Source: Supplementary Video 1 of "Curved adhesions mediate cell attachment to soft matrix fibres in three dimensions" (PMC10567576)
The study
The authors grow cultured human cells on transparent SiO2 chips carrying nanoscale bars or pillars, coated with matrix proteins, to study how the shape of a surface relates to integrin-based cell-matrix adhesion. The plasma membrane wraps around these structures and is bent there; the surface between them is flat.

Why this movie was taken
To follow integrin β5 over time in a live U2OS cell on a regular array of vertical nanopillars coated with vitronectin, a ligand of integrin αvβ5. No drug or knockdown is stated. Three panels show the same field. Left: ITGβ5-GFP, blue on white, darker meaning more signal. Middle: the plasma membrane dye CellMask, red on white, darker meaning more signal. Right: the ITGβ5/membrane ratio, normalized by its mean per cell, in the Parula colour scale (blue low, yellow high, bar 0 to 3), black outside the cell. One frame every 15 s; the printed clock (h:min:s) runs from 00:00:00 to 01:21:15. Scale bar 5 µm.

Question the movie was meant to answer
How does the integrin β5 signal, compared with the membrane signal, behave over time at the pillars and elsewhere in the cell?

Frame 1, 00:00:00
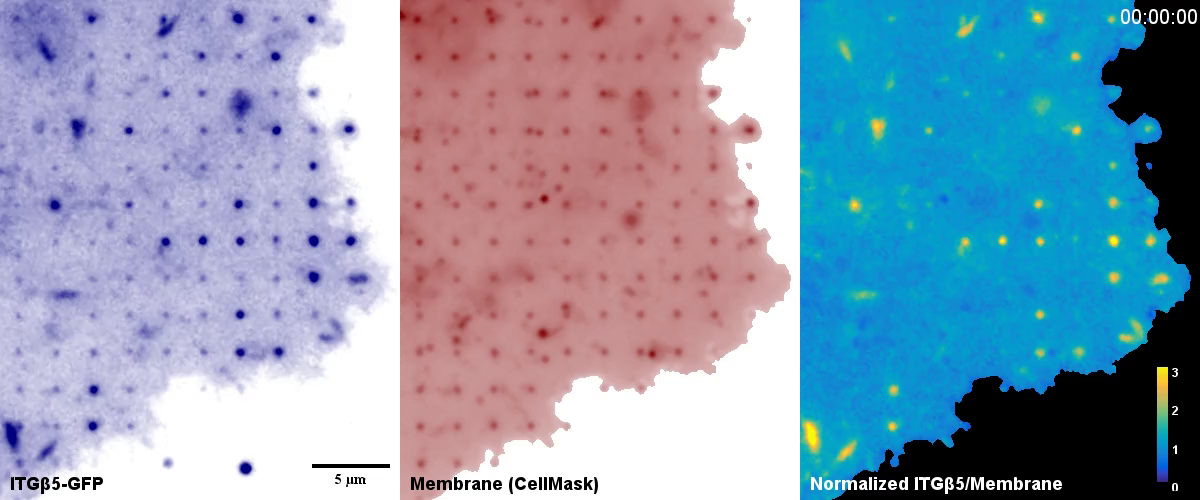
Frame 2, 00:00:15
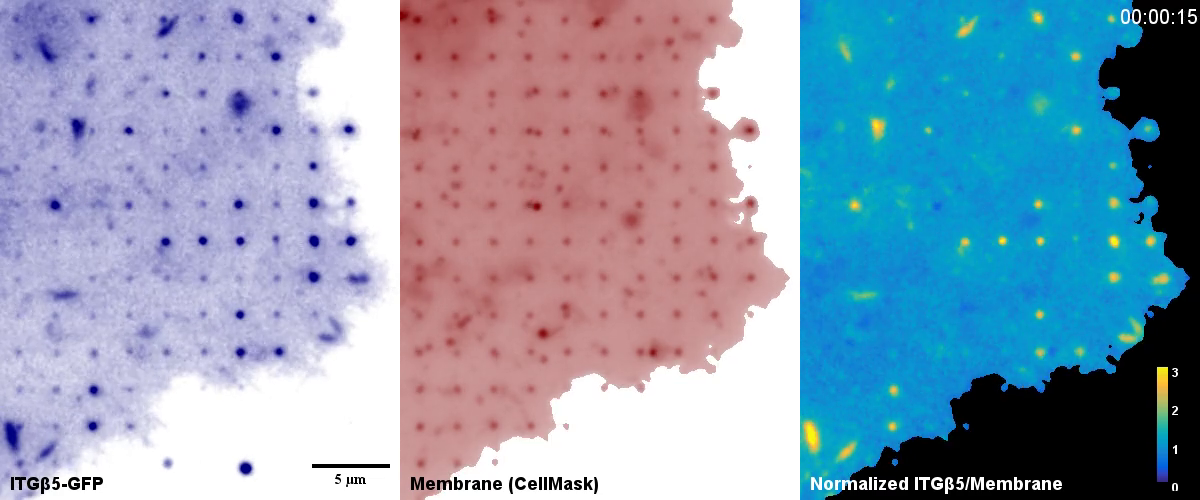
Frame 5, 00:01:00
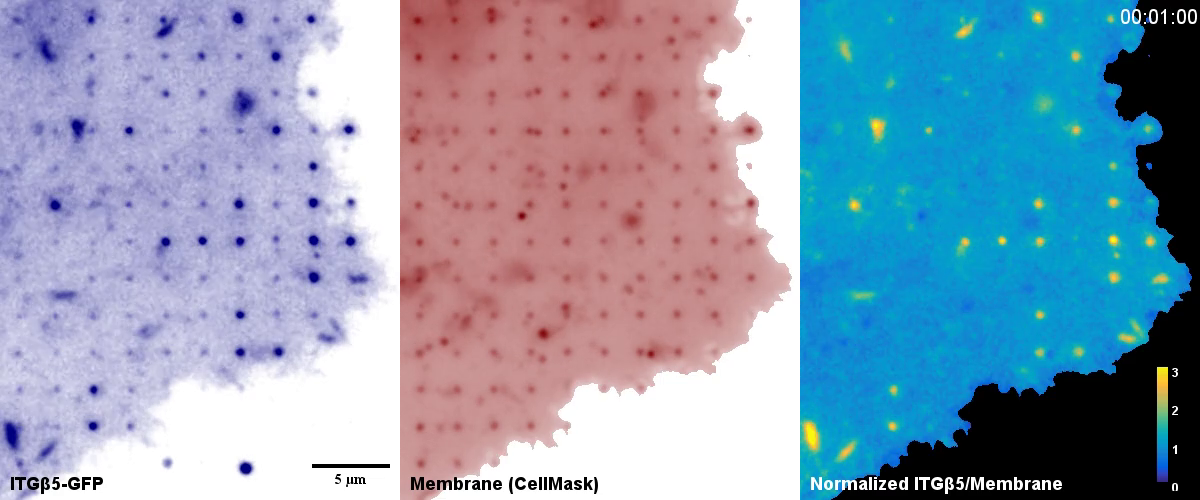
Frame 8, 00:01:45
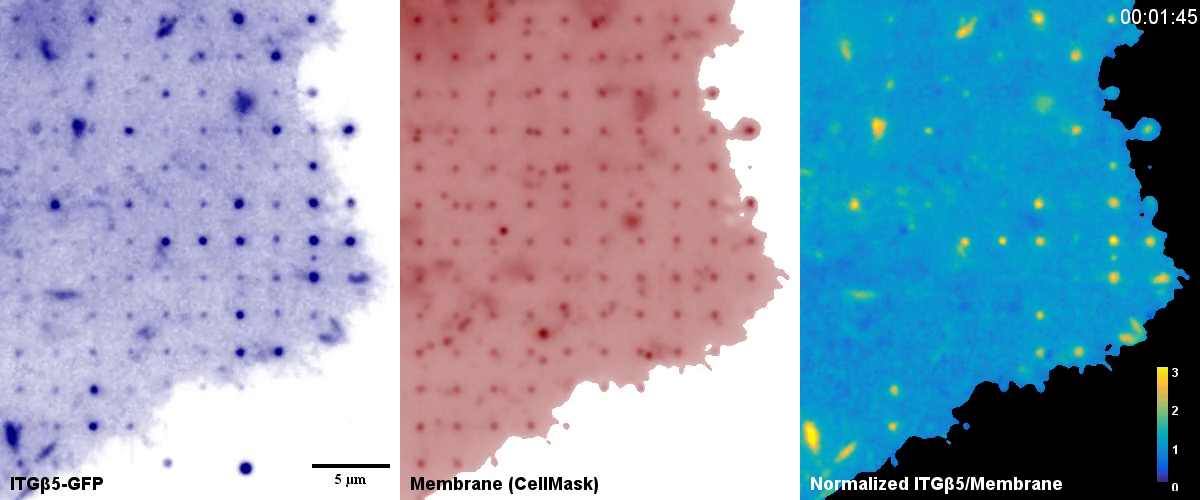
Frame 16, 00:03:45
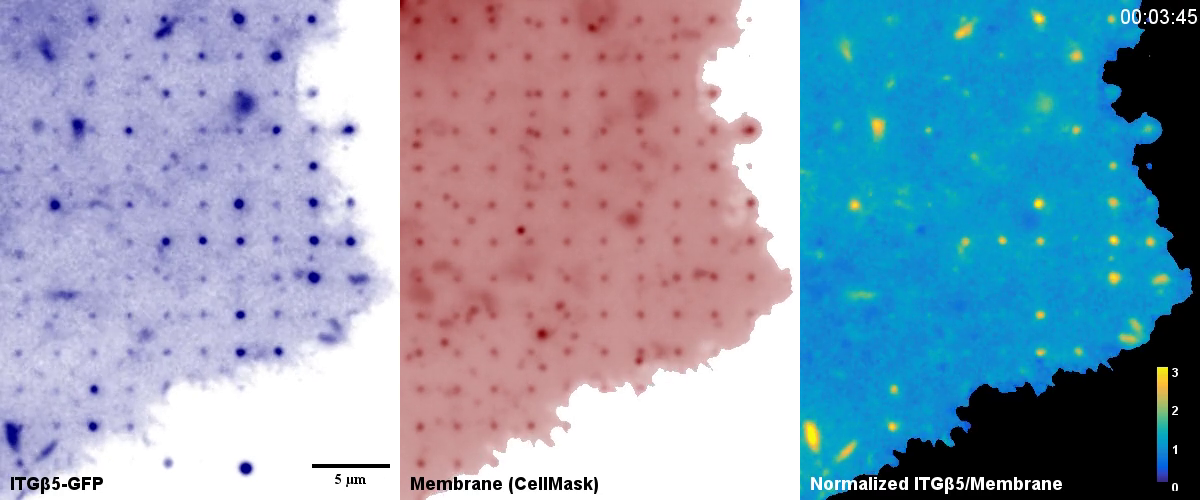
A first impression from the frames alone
Β5 clusters on bent membrane last over 80 minutes, but only at a minority of wrapped pillars. Seen: CellMask marks most pillars, but only about 19 of roughly 100 start at β5/membrane ratios of 2–3. Eleven of these never drop below about 1.9 in 81 min, while wrapped neighbours stay near 1. Extra membrane alone cannot explain this, because the ratio divides it out. Established: many clathrin structures and nascent adhesions turn over in minutes, although flat clathrin lattices and mature focal adhesions can last much longer. Inference: these may be a curvature-associated adhesion class, with wrapping permissive and a second factor (ligand, adaptor or degree of wrapping) deciding which pillars fill.

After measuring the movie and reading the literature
Long-lasting adhesion spots on some nanopillars only
The adhesion receptor integrin β5 gathers on about a fifth of the tiny pillars one cell wraps, and on 11 of 19 of these it stays strong for 81 minutes, a pattern the source paper already reports from this same movie.

In one live cell, integrin β5 settles on a minority of the pillars the membrane wraps. All 108 followed pillars carry a membrane dot, but only 18 or 19 start at a β5/membrane ratio of about 2, and 11 of these never drop below 1.9 in 81 minutes. Filled and empty pillars form two groups. The visible amount of membrane predicts filling only weakly, though significantly (AUC 0.62-0.66; Spearman 0.29).

Three results limit the word 'persistent'. The displayed ratio rises 17% across the field, and against the local surround the filled group declines from 2.10 to 1.71. The persistent share depends on the cut-off: 21 of 26 pillars never fall below 1.5, but only 7 of 18 never fall below 2.0, and after baseline correction the shares are 18 of 26 and 4 of 18. In the one other time-lapse, 29 of 99 pillars are bright, but 9 of those 29 dip below half their starting signal in 22 minutes; that movie has no membrane channel. Some GFP fading is possible, since a dim spot outside the cell loses about 20%.

The interpretation, a curvature-associated adhesion class, rests on the paper's experiments, not on this movie. The paper reports the finding from this very field: about 30% of pillars, 24 of 28 lasting over 80 minutes, two assembling and three disassembling without a change in wrapping, with kymograph and trajectories. It also carries out most of the checks the first reader proposed. Vinculin and pFAK do not follow β5 at pillars; talin-1, paxillin and zyxin do. Clathrin machinery is weakly correlated and dispensable. FCHo2 correlates, and its knockdown reduces β5. EDTA and gelatin largely remove the enrichment, and other β subunits do not prefer curvature.

What selects an individual pillar is untested. FCHo2 and β5 depend on each other, vitronectin was not mapped in this cell, and filled pillars are commoner near the edge (9 of 30 versus 1 of 31 deep inside).

The nearest other papers I opened describe long-lived αvβ5 scaffolds or clathrin-based reticular adhesions, without pillar curvature. One side trend I did not find discussed is that β5-rich area doubles off the pillars while it halves on them. It is one cell and a link is unproven. The main finding is real, correctly read and already published with this movie.

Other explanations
Clathrin lattice (2%): long-lived αvβ5 lattices exist, but AP2, EPS15 and clathrin correlate only weakly with β5 at pillars (about 0.2) and their knockdown leaves curvature preference intact. Ordinary focal adhesion (1%): vinculin and pFAK do not follow β5 at pillars. Degree of wrapping as main cause (1%): the membrane dot predicts filling only weakly (AUC 0.62-0.66), but the association is significant and diffraction-limited dye would miss fine gaps. Fixed vitronectin or pillar differences as full cause (1%): per-pillar ligand was not imaged in this cell; the paper images even-looking coating on nanobars (Fig. 1e,j), and slow filling and emptying argue against a purely fixed cause. A share of the choice from these or from cell position is not excluded: 9 of 30 pillars within 3 µm of the edge are filled versus 1 of 31 beyond 10 µm.

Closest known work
PMC10567576 (opened; source): same field, same observation and conclusion; only the cut-off-dependent count differs. PMC10920918 (passages opened): long-lived, low-turnover αvβ5 scaffold shared by focal and non-canonical adhesions that interconvert, in C2C12 cells; not pillar curvature. PMC10225744 (passages opened): long-lasting αvβ5 reticular adhesions on flat clathrin lattices in U2OS; clathrin-dependent, unlike these. PMC9234671 (not opened, abstract only): β5 in focal adhesions versus flat clathrin lattices. Left as new: nothing in the main claim.

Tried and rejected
Drift: followed in both movies; Video 2 moves 1 px at most in sampled frames and correcting it did not change the result. Focus or membrane loss: membrane dots at changing pillars change much less than β5. Bleaching: bright outside spot constant but saturated, dim one falls about 20%, so not fully rejected. Saturation: up to about half of core GFP pixels saturated at the brightest pillars, relevant to the GFP panel. Clustering of filled pillars: 9 adjacent pairs versus 5.8 expected with edge distance matched, p=0.09, not claimed. My first off-pillar area count left out edge pillars from the mask; redone with all lattice pillars, same trend. First correlation run failed on missing values and was redone. My first draft stressed the most favourable cut-off (17 of 21 at the end); now the range is given.

